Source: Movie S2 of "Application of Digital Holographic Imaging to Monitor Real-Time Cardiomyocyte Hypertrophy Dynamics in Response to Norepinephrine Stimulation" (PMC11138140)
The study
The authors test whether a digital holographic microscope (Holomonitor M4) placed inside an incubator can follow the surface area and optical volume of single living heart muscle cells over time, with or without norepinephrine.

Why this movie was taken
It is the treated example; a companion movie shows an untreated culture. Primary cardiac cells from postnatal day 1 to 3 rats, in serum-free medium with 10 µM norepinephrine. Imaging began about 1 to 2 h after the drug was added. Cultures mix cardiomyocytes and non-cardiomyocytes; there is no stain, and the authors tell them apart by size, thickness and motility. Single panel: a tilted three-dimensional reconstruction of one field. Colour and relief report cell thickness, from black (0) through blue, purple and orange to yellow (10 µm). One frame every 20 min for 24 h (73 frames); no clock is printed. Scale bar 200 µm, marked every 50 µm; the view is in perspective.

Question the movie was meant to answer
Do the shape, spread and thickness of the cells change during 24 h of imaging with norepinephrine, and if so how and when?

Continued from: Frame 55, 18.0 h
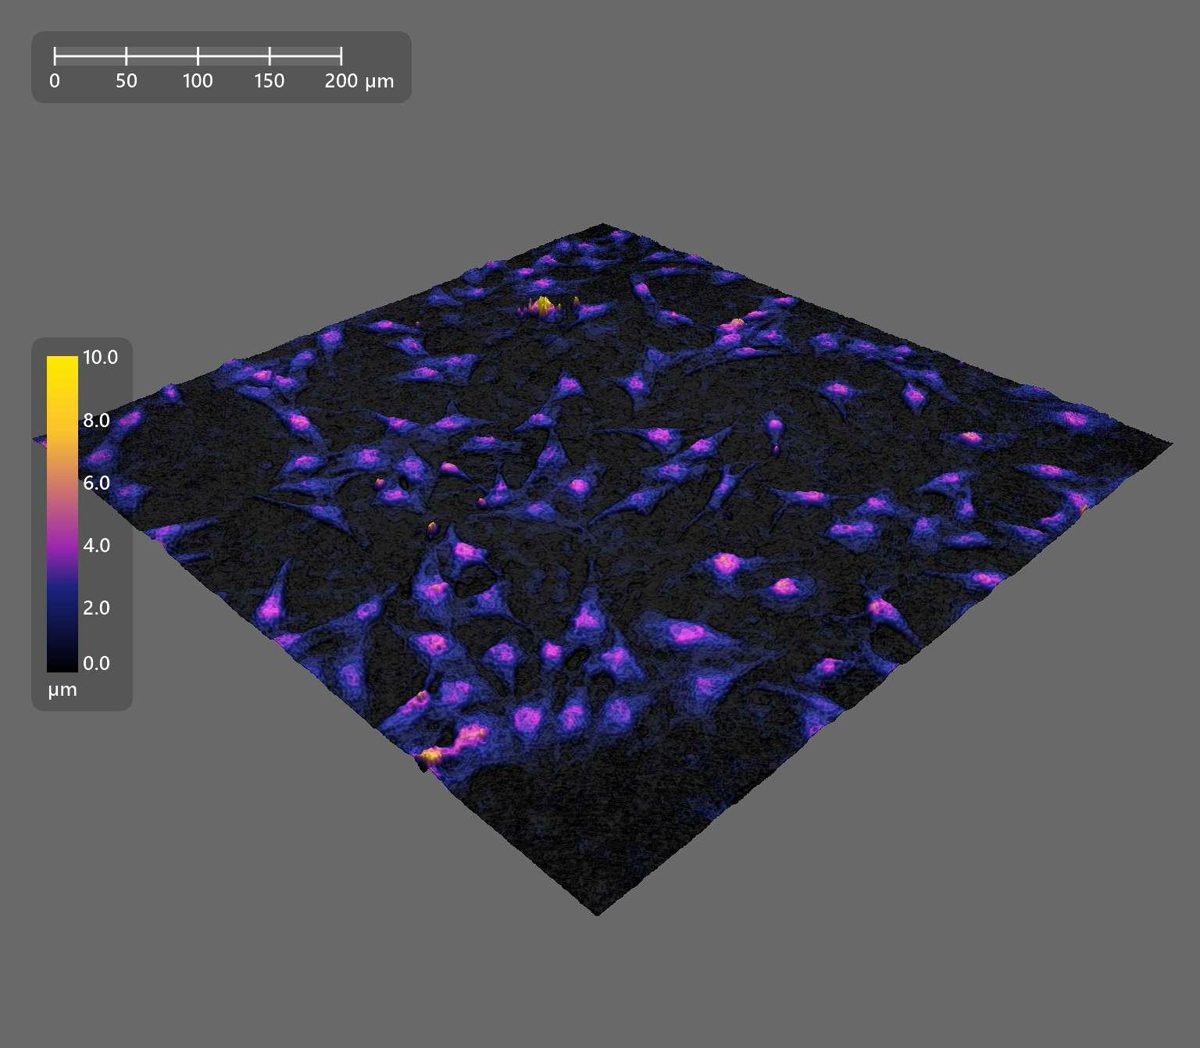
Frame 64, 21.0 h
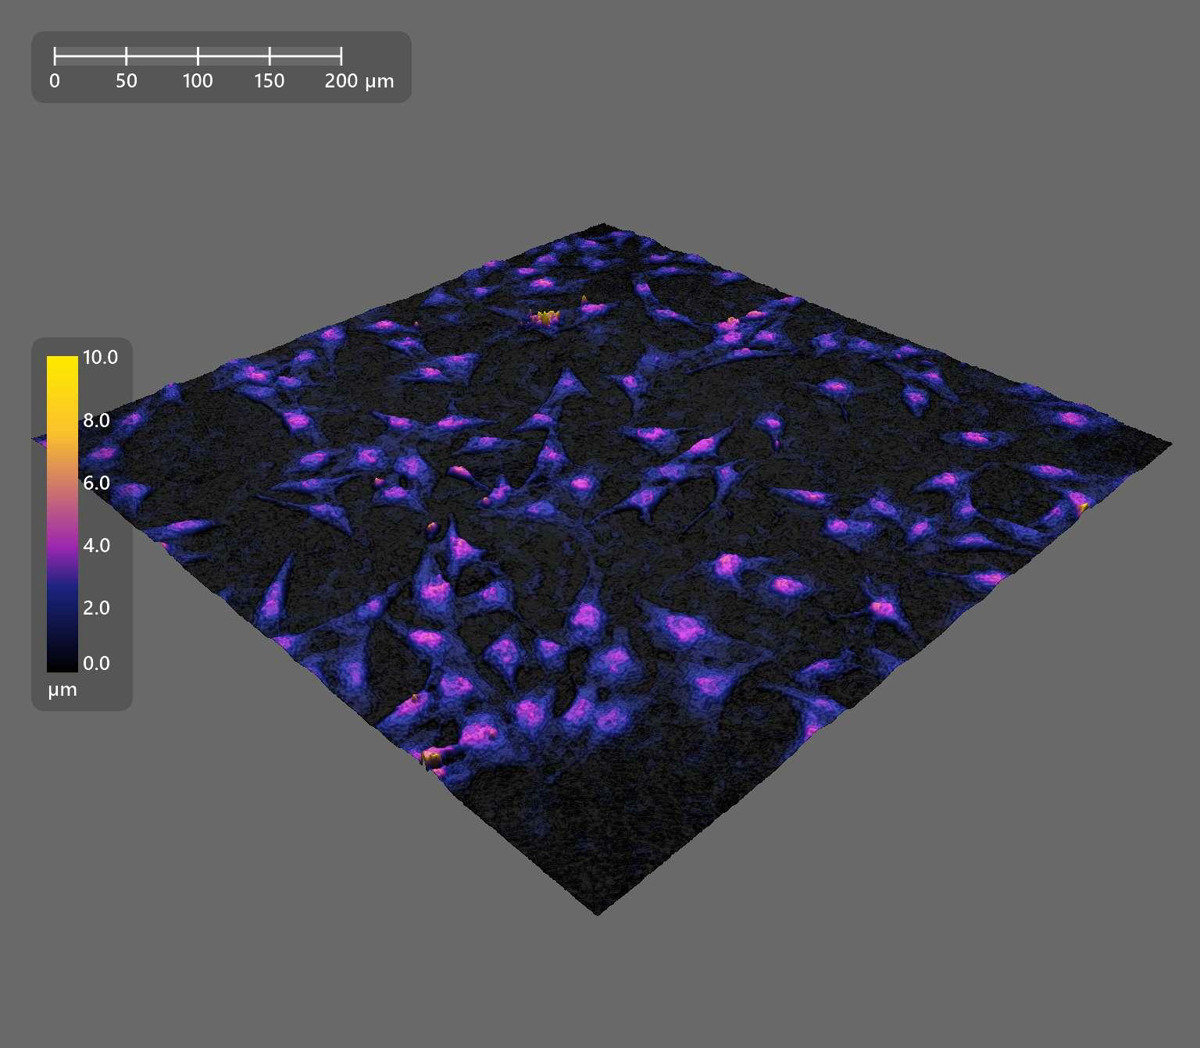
The attached cells keep trading height for footprint, with no culture-wide rise in thickness. The inner part of the front-left mass settles gradually from about 5–6 to 4–5 µm and broadens, while its outer tip stays tall. At the right, a compact 6 µm cell gains a thin skirt and drops to about 4–5 µm, consistent with spreading on new adhesions.

Contractility reshapes others: the two right-hand cells of the front row draw together, their centres closing from about 23 to 14 µm, mostly after 20 h, perhaps pulling on a shared contact. A spindle at right front shortens its long process into a compact star.

In the broad pair and a few front neighbours, the thicker central zone widens while its peak does not rise. Mid-field centres shrink and widen again by a similar amount, so part of this is fluctuation or a shift of the phase baseline. Across the field, however, the cells now cover about a third more substrate than at the start, and their summed thickness is about a fifth higher. That is the first change compatible with early hypertrophy. Thin margins becoming thick enough to register, or cells entering the field, could also add to it, so norepinephrine's part remains unproven.

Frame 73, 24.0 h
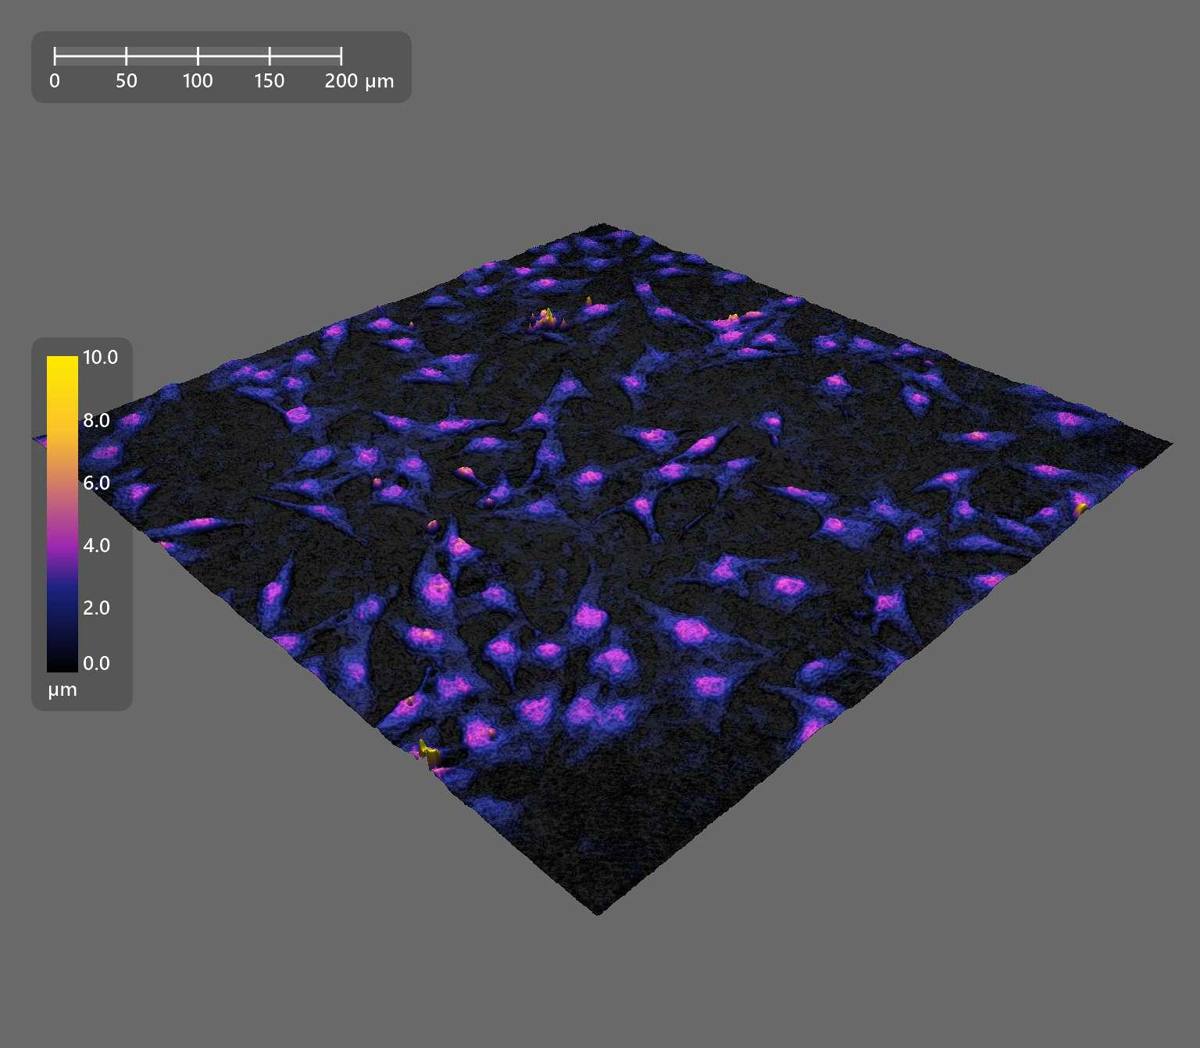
A very thin migrating cell again makes the largest change, so non-cardiomyocyte motility remains the clearest behaviour at 24 h. It enters at the right front edge, near the corner, by 22 h and travels about 75–80 µm to the front-left edge while staying about 2–3 µm thick; it may be the earlier migrant returning.

Elsewhere, attached cells exchange height for footprint. The rounded cell to the right of the broad pair becomes a flatter, multi-armed polygon, mostly after 22.3 h, and the compact star at right front lowers as its arms widen. The two converging front-row cells come to lie against each other, their centres forming one twin-peaked zone. In mid-field, two neighbours pull into slimmer bodies, one leaving a long curved trailing process, probably through actomyosin retraction.

Front-cluster centres gain about 0.3 µm, mostly by 22.7 h, which only restores a level they had at 19 h; the broad cell dips at 21.7–22 h and recovers. Such quick, reversible swings are not growth. Over the day, though, covered area has risen by about 40% and summed thickness by about a quarter, with little change in the number of cell centres. This leaves a real, modest volume gain possible, spread through wider cells instead of taller ones.

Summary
Newborn rat heart cells set their shape by balancing actin-driven spreading and adhesion against actomyosin contraction; norepinephrine could add slower growth through adrenergic receptors. At 0 h, many cells are slender, with centres 3–6 µm thick and a few bodies at the 10 µm ceiling. Over 0–9 h, many extend or flatten, while some shorten or round up. A small cell collapses at about 6.7–7 h and never respreads, so it probably died. Front-cluster centres change little, staying near 4 µm and varying by a few tenths. A thin, fast cell, or several like it, crosses the bare front substrate at about 9.3–11, 13–18 and 22–24 h. The tall front-left mass lowers gradually, its inner part reaching 4–5 µm by 21 h. By 24 h, the cells cover about 40% more substrate than at the start and few tall bodies remain. Redistribution explains the flattening, but summed cell thickness also rises by about a quarter, mainly after 12 h, so some growth is possible.

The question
The movie answers partly. Shape changes from the first hours, as spindles become broader polygons. Spread builds later: the cells cover about 14% of the field at first, 15% by 6–8 h, 17% by 12–14 h and 20% at the end. Thickness falls from the top down: area above 6 µm shrinks from about 0.5% to below 0.1% of the field, mostly by 16 h, while typical centres stay just above 3 µm when averaged over each centre. Summed thickness, a rough stand-in for volume, is flat to 8 h and then climbs; some isolated cells gain up to half, others hardly any. In the untreated companion field, area and summed thickness stay within about 6% of their starting values, and tall bodies persist. Elsewhere, 24 h of norepinephrine enlarged the surface area of neonatal rat cardiomyocytes (PMC8774121). The trends here agree, but each condition is one field of uncertain cell types with different starting density. Clipping at 10 µm, thin margins, cell entry and baseline drift also affect the sums, so norepinephrine cannot be named as the cause.

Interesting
1. The treated culture spreads and loses its tall bodies (0, 12 and 24 h), while the untreated field does neither overall. Norepinephrine may favour adhesion and spreading, or the fields may differ in density and myocyte fraction. I am moderately confident in the contrast, less in the cause. Segmented area and volume of troponin-positive cells in many matched fields, with α- and β-blockers, would test it.

2. A flat migrant reverses direction at 15.7–16 h, near the thin margin of the front-left mass but without visible contact, and can cover about 60 µm in 20 min. It could be a fibroblast or a macrophage-like cell. The reversal is fairly secure; its identity, and whether it is the cell seen at 9.3–11 h or 22–24 h, are not. Faster imaging followed by vimentin, CD68 and troponin staining of the same field would help.

3. A back-left cell rounds at 4.7–6 h, lowers again by 9 h and is about 5 µm thick by 12 h, without dividing. It can be followed in every frame, so the event is secure; whether it is reversible contraction, partial detachment or a failed mitosis is not. Imaging every minute with live actin and DNA labels, with and without adrenergic blockers, would separate these and test the drug's role.

